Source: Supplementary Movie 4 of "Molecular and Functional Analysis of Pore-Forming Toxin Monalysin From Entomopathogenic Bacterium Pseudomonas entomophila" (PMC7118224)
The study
The authors purify the toxin Monalysin from the insect-infecting bacterium P. entomophila in its uncleaved form (pro-Monalysin). They use trypsin to cut it into the cleaved form, and study toxicity, electrical behaviour in lipid membranes, and structure by high-speed atomic force microscopy (HS-AFM).

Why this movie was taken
To watch pro-Monalysin while the protease is added. There are no cells: purified protein lies on a mica surface in PBS buffer at room temperature and is scanned by a tapping probe. Colour shows height, not fluorescence: dark is low, bright is high (scale 0–15 nm). One panel, 200 × 200 nm, 100 × 100 pixels scanned, 0.33 s per image. The printed clock runs from -7.92 s to 96.03 s; trypsin is injected at 0 s. The last frame is labelled 0.02 mg/mL trypsin; the paper also used 0.2 mg/mL, and whether this file includes that run is unsure. AFM images were lost for a while during injection.

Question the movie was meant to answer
Does the appearance or height of the pro-Monalysin molecules change after trypsin is added, and if so, when and how?

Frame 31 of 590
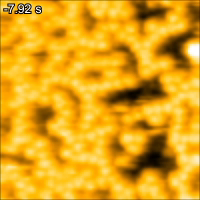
Pro-Monalysin, packed into a nearly continuous layer on the mica, is still in its pre-protease state, about 8 s before trypsin is injected. Monalysin is a β-barrel pore-forming toxin that P. entomophila uses against the insect gut. Crystallography from other work shows that the uncleaved form is a stable 18-mer: two nine-subunit discs stacked face to face, with the membrane-inserting segments buried between them. Proteases, from the host gut or the bacterium, remove an N-terminal propeptide. This is thought to let the discs separate, exposing the segments that insert into a membrane as a pore. With no membrane here, the experiment tests only the first step: whether cleavage changes the assembly, for instance by lowering its height.

The layer is crowded with rounded particles of fairly uniform height, roughly 10 nm across, plausibly single oligomers, though their subunits and any central hollow are not resolved at 2 nm per pixel. Gaps expose lower ground, probably mica, giving a baseline for later height changes. One much taller body is probably an aggregate or extra stacked protein. Streaked gap edges suggest loosely held molecules shifting during the scan, so later losses could reflect desorption or tip disturbance as well as cleavage.

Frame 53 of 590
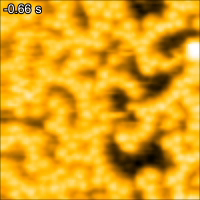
Uncleaved pro-Monalysin is already moving sideways on the mica before any trypsin is present, but its height is not changing. The molecules that move are those bordering gaps, where fewer neighbours hold them in place. Within about a second, particles filled one arm of the large lower gap, and part of that arm later reopened. The central gap narrowed to a pocket as particles moved into it, and a second hole opened beside it just before injection. In the crowded interior, the curved groove left of centre persists, so packing seems to restrain most oligomers there.

Gaps open in one place as they close in another, with no obvious net loss of protein. This suggests that whole assemblies are sliding or hopping, by diffusion, tip pushing or both, and it supports the earlier reading of loosely held molecules. The baseline is therefore mobile but uniform in height: rearrangement after 0 s will not by itself indicate cleavage, whereas a lasting drop in particle height would be more telling.

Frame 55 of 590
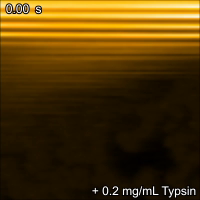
Trypsin now enters the buffer above pro-Monalysin, but the protein layer shows no sign yet of responding to it. In the final third of a second before injection, the molecules kept shuffling as before: the newer hole beside the central pocket lengthened as particles at its edge moved, while the strand of particles dividing the two became more continuous, and a strand beside the tall body shifted, widening the gap there. That remodelling precedes trypsin, so it cannot be cleavage.

At 0 s, the abrupt banding and darkening reflect the injection disturbing the probe, not a collapse in molecular height. Faintly, the large lower gap keeps its shape, with the same particles projecting into it, so at least that part of the layer survived the injection.

The frame prints 0.2 mg/mL, so this run begins at the higher dose, roughly 9 µM trypsin once mixed. Trypsin probably still has to mix and reach exposed Lys or Arg sites in the propeptide, so cleavage may have barely begun, and height cannot be judged until imaging recovers.

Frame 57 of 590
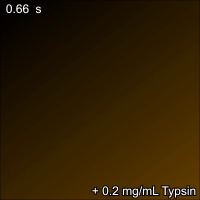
Pro-Monalysin's first encounter with trypsin is going unseen: the probe has lost the surface, so nothing over these 0.66 s reports the state of the toxin. The height signal saturates at 0.33 s and then becomes a smooth ramp with no particles, gaps or tall body. That ramp is most likely a tilt correction applied to an empty signal. It should not be read as bare mica after the layer has dissolved or washed off, nor as flattened oligomers.

Trypsin is probably still being carried toward the mica. A protein of about 23 kDa diffuses only around 10 µm in this time, so delivery across the chamber depends on the stirring from the injection. Some exposed propeptides may already be cut, but this can be neither shown nor excluded. Because cleavage could start during the blackout, its onset may be missed. Particle height and coverage when imaging returns must be compared with the layer before injection, allowing for the jolt itself dislodging protein.

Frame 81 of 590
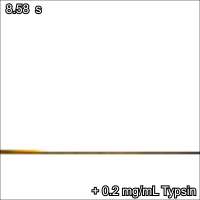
Pro-Monalysin has now spent about 8.6 s in contact with injected trypsin without being observed, so the first possible seconds of cleavage are missing from the record. The signal stays an unchanging, featureless ramp through 7.26 s, which supports the earlier reading of a lost surface: a real layer this mobile would have shown some shuffling. At 8.58 s nearly every scan line is off the height scale and one narrow band passes through it. The probe is probably being brought back toward the mica; the toxin has not swollen or piled up beyond 15 nm.

Underneath, trypsin has had longer to mix and reach the layer. At roughly 9 µM, accessible propeptide sites could plausibly be cut within seconds, though sites shielded by crowding or by the mica should be slower. Cut subunits may also stay assembled, so cleavage need not lower the particles at once. None of this can be tested until they reappear.

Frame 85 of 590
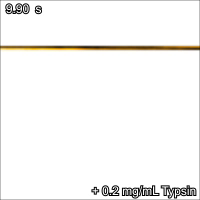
Pro-Monalysin is still hidden at 9.9 s after injection, so nothing here shows whether cleavage has changed it. The signal flips between the empty ramp (8.91 and 9.57 s) and frames offset or driven off scale, with only a few scan lines differing (9.24 and 9.90 s). No particle or gap can be recognised in those lines. Toxin assemblies could not swell and recover across the whole field every third of a second, so these swings are momentary probe disturbances or contacts. The return to the mica I suggested at 8.58 s has not yet become stable.

Underneath, trypsin probably keeps working. With typical trypsin efficiencies and about 9 µM enzyme, exposed sites would be cut over roughly 0.1 to 10 s, so cleavage could be anywhere from partial to nearly complete. Trypsin, positively charged at this pH, may also stick to negatively charged mica in the gaps, so small new particles there later need not be released Monalysin.

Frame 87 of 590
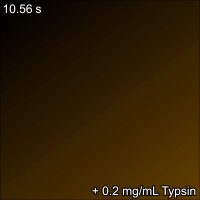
Pro-Monalysin remains unobserved at 10.56 s, and its state after more than ten seconds with trypsin is still unknown. The off-scale signal at 9.90 s gives way to the same smooth, empty ramp at 10.23 and 10.56 s, with no particles or gaps. That return supports reading the swings as brief probe disturbances rather than anything the toxin did, and shows that stable contact with the layer has not been regained.

Any cutting under way is probably continuing, which narrows what the movie can answer. A slow change, such as cut 18-mers gradually separating into discs, could still be caught once imaging recovers. A change finished within these seconds would appear only as a difference from the layer before injection, without its timing or order, and would be hard to separate from protein displaced by the injection itself.

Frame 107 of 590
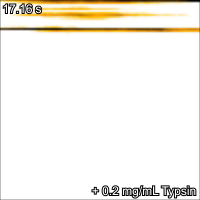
Pro-Monalysin stays hidden through 17.16 s, so its response to trypsin over these further 6.6 s is unknown. The signal keeps the same empty ramp to 16.50 s, then goes almost entirely off scale from 16.83 s. At 17.16 s only a few scan lines near the start of the image fall within range, and they contain no particle or gap. As at 8.58–9.90 s, this is better explained by the probe being disturbed or re-approaching than by the toxin rising beyond 15 nm, and the earlier episode did not restore contact.

Trypsin has probably had time to cut many exposed propeptides, though sites pressed against neighbours or mica may remain intact. If cleavage frees the two discs, the mica-bound one could stay while its partner drifts into the buffer, leaving particles roughly half as tall or lower. If the cut discs still hold together, height may barely change. Recovered images could distinguish these outcomes, but not changes completed during the blackout.

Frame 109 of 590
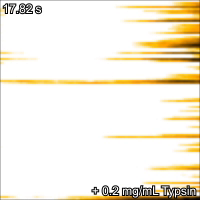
Pro-Monalysin is still out of view at 17.82 s, so its response to trypsin remains unknown. The height signal stays almost wholly off scale through 17.49 s. At 17.82 s many scan lines fall back into range, mostly toward the same end of each line. Most of these streaks are only a few nanometres wide but tens of nanometres long, and they rarely match on neighbouring lines. A 10 nm oligomer should span about five lines, so these are not toxin particles or fibres formed by cleaved protein. More likely the probe is swinging in and out of range as it re-engages, though the failed return near 9 s advises caution.

Trypsin is probably still acting on the layer. Any released propeptide fragments would be too small and mobile to image here. If discs have separated, their newly exposed hydrophobic segments have no membrane to enter, so they might instead stick to neighbours. Clumping, as well as lowered height, is therefore worth checking when particles reappear.

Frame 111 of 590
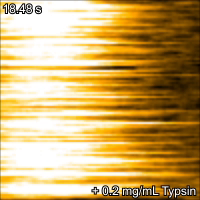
Pro-Monalysin is probably coming back within reach of the probe at 18.48 s, about 18 s into trypsin exposure, but no oligomer can yet be recognised, so its cleavage state is still unknown. Unlike the failed return near 9 s, recovery is now progressive: in each image from 17.82 s more of every scan line falls within range, spreading from the same end. There, faint mottling spans several neighbouring lines, as a real surface should, though it cannot be assigned to toxin, trypsin or mica. The steep fall in height along the lines is the probe settling, not a layer thinned or stripped on one side.

Cut 18-mers, if present, may be held together less firmly, so an unsteady tip could pull them apart or sweep them away. The probe may also land on a different patch after the jolt, so average particle height will be a safer comparison than the positions of individual gaps.

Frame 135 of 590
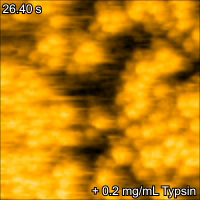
Pro-Monalysin has survived about 26 s with trypsin as an assembled, surface-bound layer: rounded particles and clusters are recognisable again by 21–24 s, confirming the recovery suspected at 18.48 s. The gap pattern at 21–23 s probably matches the one before injection, displaced by roughly 90–100 nm, with the former large lower gap now at the centre. If so, part of the same layer is back in view and kept its layout through the blackout. There has been no wholesale dissolution or uniform collapse in height, so if cleavage is advanced, most particles have kept their shape.

The layer is nevertheless loosening around its gaps. Separate openings at 21.12 s have widened and joined by 26.40 s into a channel leading from the upper gap into the central one, and one particle in the upper gap at 25.08 s is gone 1.3 s later. Distinctly lower particles now sit between taller clusters, which differs from the uniform layer before injection. They could be altered or partly dismantled 18-mers, but also oligomers lying differently. Gap widening likewise fits loss of cut protein, tip sweeping or simple sliding, and the recovering contrast exaggerates it. Whether the low particles accumulate will be the better test.

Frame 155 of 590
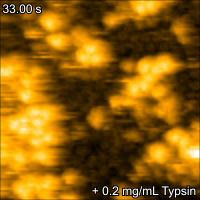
The pro-Monalysin layer is now breaking up, with a clear net loss of tall protein rather than the balanced shuffling seen before trypsin: tall cover falls from about 60% of the field at 27 s to 35% at 33 s. Much of this falls between 27.4 and 29.7 s, when the packed region on the far side of the central channel crumbles into islands; loss then slows, and the opposite edge recedes more gradually. Protein beside gaps goes first, probably because it is both reachable by trypsin and poorly held by neighbours.

A particle in the channel gives the best evidence on height. Nearly as tall as its neighbours (9–10 nm against 10–11 nm) until 27.7 s, it drops to about 7.5 nm by 28.4 s and stays there through 33 s. That lasting step is too small for a lone disc: cleaved Monalysin recorded separately on mica stands only about 4 nm high. A partly altered 18-mer, or one low unit resting on another, fits better.

The newly exposed floor is finely granular. The same study's recordings without trypsin show firm tapping alone stripping such a layer down to a similar floor, so the granules are probably Monalysin left on the mica. Tip force could therefore be helping here, although the gentlest tapping left a layer intact for over a minute.

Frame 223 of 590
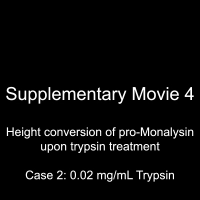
By the end of the 0.2 mg/mL run, pro-Monalysin's tall layer has been eliminated from this patch. Most of what remained is lost between 33 and 41 s, as tall cover falls from about 35% to 11%. The remaining clusters erode inward, the big one going from a crowded group to a pair at 44.22 s, one particle at 47.85 s and low stubs at 51.81 s. Exposed oligomers going first fits trypsin reaching them as neighbours depart, though tip sweeping could help.

Two lower states outlast the 10–11 nm particles, with few heights in between. About eight intermediate particles, including the one in the channel, hold at roughly 7–8 nm. Beneath lies a carpet of granules only 2–3 nm high and about 12 nm apart. It resembles the packed, roughly 4 nm layer formed by already cleaved Monalysin in a separate recording, where occasional second-tier particles reach about 8 nm. The carpet is thus probably single nine-subunit discs left on the mica, and the intermediates may be stacked low units or partly altered 18-mers. Because firm tapping without trypsin leaves a similar carpet, it shows conversion to a low form but not which agent separated the discs.

The title card calls this height conversion and introduces a separate 0.02 mg/mL run: tenfold less enzyme should slow the change if cleavage drives it.

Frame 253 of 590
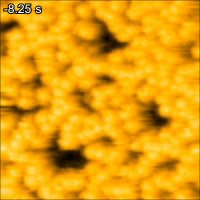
A fresh layer of uncleaved pro-Monalysin is back in its assembled, tightly packed state, 8.25 s before the lower trypsin dose. This is a new patch, not recovery of the digested one. Rounded particles roughly 10 nm across stand at nearly uniform height, as in the first run before injection, so the intact 18-mer probably gives this tall layer reproducibly. A few low spots among them could be small vacancies or shorter particles.

Packing is interrupted by a few separate gaps, the largest about 30 nm wide, enough to have held several oligomers. Its floor shows no clear granules, which weakly suggests that the granular carpet in the first run formed after trypsin, though the probe may not resolve the bottom of so narrow a pit. The gaps blur mainly on one side, so probe lag may contribute as well as loose molecules.

At about 0.9 µM trypsin, cleavage should be roughly tenfold slower, so more of the height change may fall after the injection disturbance.

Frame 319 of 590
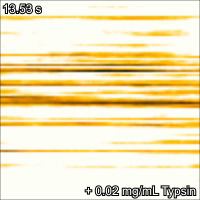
Before the lower trypsin dose, uncleaved pro-Monalysin keeps rearranging without losing height, so this second layer is mobile as the first was. Between -8.25 and -4.62 s, a particle at the lower edge of the largest gap takes up a place inside it while a new opening appears behind, as if a vacancy had been swapped. By -3.63 s the gap has reopened on the side facing that particle. Several small crevices also open and close, but the low area stays near 7–10% of the field, so modest rearrangement after injection would not by itself indicate cleavage.

At 0.00 s, as trypsin enters, the layer is still visible in the lower part of the image with the largest gap in place, so the injection itself did not strip it. The probe then loses the surface. At 13.53 s, pro-Monalysin is hidden: the signal is mostly off scale, with streaks running the whole scan line, which fits an unsettled probe rather than toxin swelling. At about 0.9 µM trypsin, exposed sites would probably take roughly 1–100 s to be cut, so many 18-mers may still be intact. Whether they stand at full height when contact returns will test the dose dependence.

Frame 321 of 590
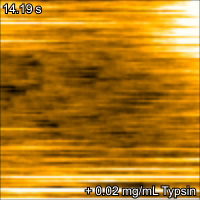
Pro-Monalysin is probably back in contact with the probe about 14 s after the lower trypsin dose, most likely still as a largely continuous layer, though single oligomers are not yet resolved. Contact returns within about two-thirds of a second: only the first scan lines are in range at 13.86 s, but nearly the whole field is by 14.19 s. Mid-field, low patches roughly 15–20 nm wide now persist across several neighbouring lines, as real gaps between clusters would. They match the gaps before injection only weakly so far, displaced by about 20 nm. The high corner and remaining line-to-line jumps come from the probe settling, so absolute height is still unreliable.

At about 0.9 µM trypsin, some propeptides have probably been cut, but many 18-mers could be intact or cut yet still holding together. The relief argues against wholesale stripping of protein, but a uniformly lowered layer could look similar; sharper particles are needed to decide.

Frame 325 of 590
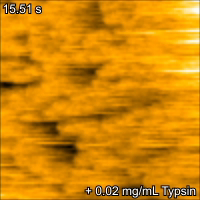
Pro-Monalysin is still a crowded, largely continuous layer about 15.5 s after the lower trypsin dose, with no sign so far of the clusters eroding. The gap pattern is largely the one seen just before injection, displaced by about 20 nm, so much of the same layer has come through the blackout with its layout intact. Rounded particles are becoming recognisable again. The low patches suspected at 14.19 s are confirmed as real gaps: the central hole, the slit at the edge of the field and the first lower pocket keep their places, and a second pocket beside it persists from 14.85 s. None widens clearly. Streaks crossing the lower pockets may be loosely held oligomers or probe lag.

The whole layer appears taller by 15.51 s, but gap floors rise along with the protein, so this is a shift in the height reference rather than swelling.

At this dose, many propeptides may be uncut, or cut while the discs still hold together. The layer's continuity argues against widespread shedding of single discs, though a uniform early loss of height remains possible. The first run was hidden at this age, so dose cannot yet be compared directly.

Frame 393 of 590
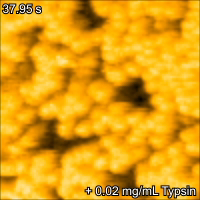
At about a tenth of the first trypsin dose, pro-Monalysin is still mostly a tall, crowded layer at 38 s, when the first run's layer was already largely gone. That is what dose-dependent cleavage predicts. It does not exclude the tip, because recordings from this study without trypsin show that firm tapping alone can strip such a layer within tens of seconds, and equal force in the two runs is not shown.

Until about 30 s, sharply resolved oligomers mainly shuffle: some slide into the large lower gap and partly fill it, then it reopens toward one side. The first possible conversion follows between 30 and 34 s, when the floors of the deep slit at the edge and the small central pocket rise from about 1 nm to about 4 nm. The largest gap stays near zero throughout, so a height-reference shift cannot explain this. About 4 nm is also the height of cleaved Monalysin recorded separately on mica, so single discs from cut 18-mers settling into vacancies are plausible; adsorbed trypsin or tall protein only partly tracked by the probe remain possible. By 38 s similar low patches lie beside several clusters. Tall particles look slightly brighter, probably from drift, not growth.

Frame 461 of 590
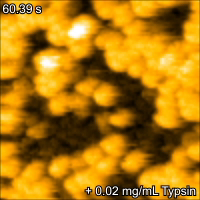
Pro-Monalysin's layer is now breaking up at the lower trypsin dose: tall cover falls from about 80% of the field at 38 s to about 50% at 60 s. Clearing spreads from existing gaps: protein leaves the lower gap by 45.5 s, then the band separating it from the central hole crumbles, mostly between 45.5 and 56.8 s, leaving one channel with islands. The densely packed region beyond it retreats only at its edge, again suggesting that neighbours protect or hold oligomers.

One isolated particle beside the opening channel shows that the intermediate state can be temporary. It holds at about 8 nm, some 2 nm below full height, from 45.5 to 53.5 s, then is gone to about 4 nm or lower by 54.1 s. Such a sudden step fits an upper unit leaving, although tip removal would look the same. Breakup starts about 15 s later than in the first run, far short of tenfold, so disc separation, mixing or tip force may also set the pace.

Very tall bodies sit on surviving clusters, one briefly at 41.6 s and another from about 44.5 s onward. They could be released discs sticking by exposed hydrophobic segments, or merely displaced oligomers.

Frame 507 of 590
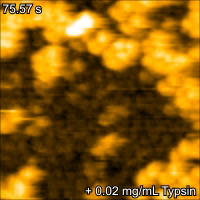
Pro-Monalysin's tall layer is now breaking down quickly, after slow loss from 60 to 65 s. Between 68 and 75.6 s the central islands vanish, the lower clusters shrink to a few remnants and the dense region beyond the channel splits and recedes, taking tall cover from about 45% of the field to below 30%. A granular low carpet is left behind, as in the first run.

The lone particle in the channel lowers in place. It already stands at an intermediate 8 nm at 65.3 s, about 2 nm below the tall clusters, then falls to about 7 nm at 68.3 s and to a lobed patch of 4–6 nm from about 69.5 s. That final height is near that of cleaved Monalysin on mica, so losing an upper unit while a single disc remains fits better than desorption of the whole oligomer.

The probe probably contributes. One very tall body disappears around a bright streak at 63 s, suggesting it was loosely held. The probe's response also changes abruptly at about 67 s: particles look sharper at once, and several features soon share one diagonal elongation, as if the tip had gained or lost protein. The fast loss and the lone particle's fall begin just then, so altered tip force could be part of the cause. Doubled shapes should not be read as dimers, nor the lobes as subunits.

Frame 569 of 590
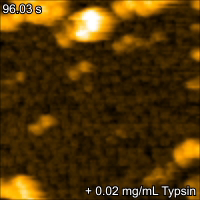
Pro-Monalysin's tall layer is now almost gone, and several clusters lower in place before they disappear. As the dense region beyond the channel shrinks inward, one cluster left isolated there stays tall to about 87 s, is reduced by 88.4 s and is only a low remnant by 90.4 s. Its larger neighbour stays tall to 91.4 s, then is lost within little more than a second, just after a brief probe disturbance at 91.7 s, and is gone from its place by 96 s. A cluster in the lower corner lowers to about 8 nm at the same time and fades by 96 s. This fits 18-mers giving way to low single discs, but the timing suggests that the tip helps remove the upper part.

The lobed patch in the channel stays mostly near 5–6 nm to about 88 s, then sinks almost into the granular carpet by 95 s, so lower states are not always stable; two other low pairs do last, their doubling probably from the tip.

A few tall clusters remain at 96 s, whereas the first run had none left by 52 s. Tall cover halves at about 70 s here against about 30 s in the first run. Slower loss at lower dose supports trypsin as a driver, but the slowing is only about twofold, each dose was followed on only one patch, and firm tapping without trypsin produces the same low carpet in this study's other recordings.

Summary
Uncleaved pro-Monalysin, known from crystallography as an 18-mer of two stacked nine-subunit discs, forms a crowded layer of particles roughly 10 nm wide and 10–11 nm high on mica. Before trypsin, molecules beside gaps shuffle sideways but the layer keeps its height. At 0.2 mg/mL trypsin, probe contact is lost from 0 to about 18 s; recognisable particles return by 21–24 s, probably part of the same layer displaced by about 100 nm. The layer crumbles from 27 s, and clusters erode inward until no tall ones remain at 52 s.

On a fresh patch at 0.02 mg/mL, the same layer reappears after injection, displaced by about 20 nm, and is still mostly intact at 38 s. Gaps enlarge from about 45 s, rapid loss follows from 68 s, and a few tall clusters survive at 96 s. Both runs end with a granular carpet 2–3 nm high, and some particles pass through or stay at an intermediate 7–8 nm. Trypsin probably cuts the propeptide, letting discs separate and leaving single discs on the mica. The movie shows lowering and loss, not cleavage itself.

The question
Yes, partly answered. After trypsin, the tall layer is converted to low material: from 27 to 52 s at the higher dose (frame 135, before breakup, to the end of that run) and mainly from 45 to 96 s at the lower dose (to frame 569). Some particles lower in place, such as the one in the first run's channel, from 9–10 to about 7.5 nm at 27.7–28.4 s. The slower loss at lower dose supports trypsin as a cause. However, the blackout (frame 85) hides the earliest response, each dose covers one patch, and no protease-free injection is shown. In the same study's recordings without trypsin, gentle tapping leaves the layer intact for over a minute, but firm tapping alone strips it to a similar carpet. Tip force may therefore assist, and disc separation by cleavage remains an inference.

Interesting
Breakup spreads from gaps, while crowded interiors last longer. Neighbours may shield cleavage sites or hold cut discs together. Firm tapping without trypsin also clears outward from gaps, so this pattern alone does not identify the cause. Vary packing density at a fixed, gentle force, with inactivated trypsin as control.

Tenfold less trypsin delays onset by only about 15 s (near 27 versus 45 s) and slows half-loss about twofold (about 30 versus 70 s). A step after cleavage, such as disc separation, may set the pace, but mixing, tip force and patch differences could explain it; fast loss in the second run begins just as the tip changes at 67 s. I am moderately unsure. Test several doses with replicates at measured force, quench trypsin midway, and measure cleavage on gels.

Three heights recur: 10–11 nm, 7–8 nm and a low carpet with granules about 11–12 nm apart. Already cleaved Monalysin recorded separately forms a packed layer about 4 nm high with a second tier near 8 nm. The carpet is therefore probably single discs rather than adsorbed trypsin, and the intermediates may be stacked low units or partly altered 18-mers. My confidence is moderate for the carpet and low for the intermediates. Image the same reaction at higher magnification, looking for ring shape and subunit number at each height, and on a lipid bilayer.

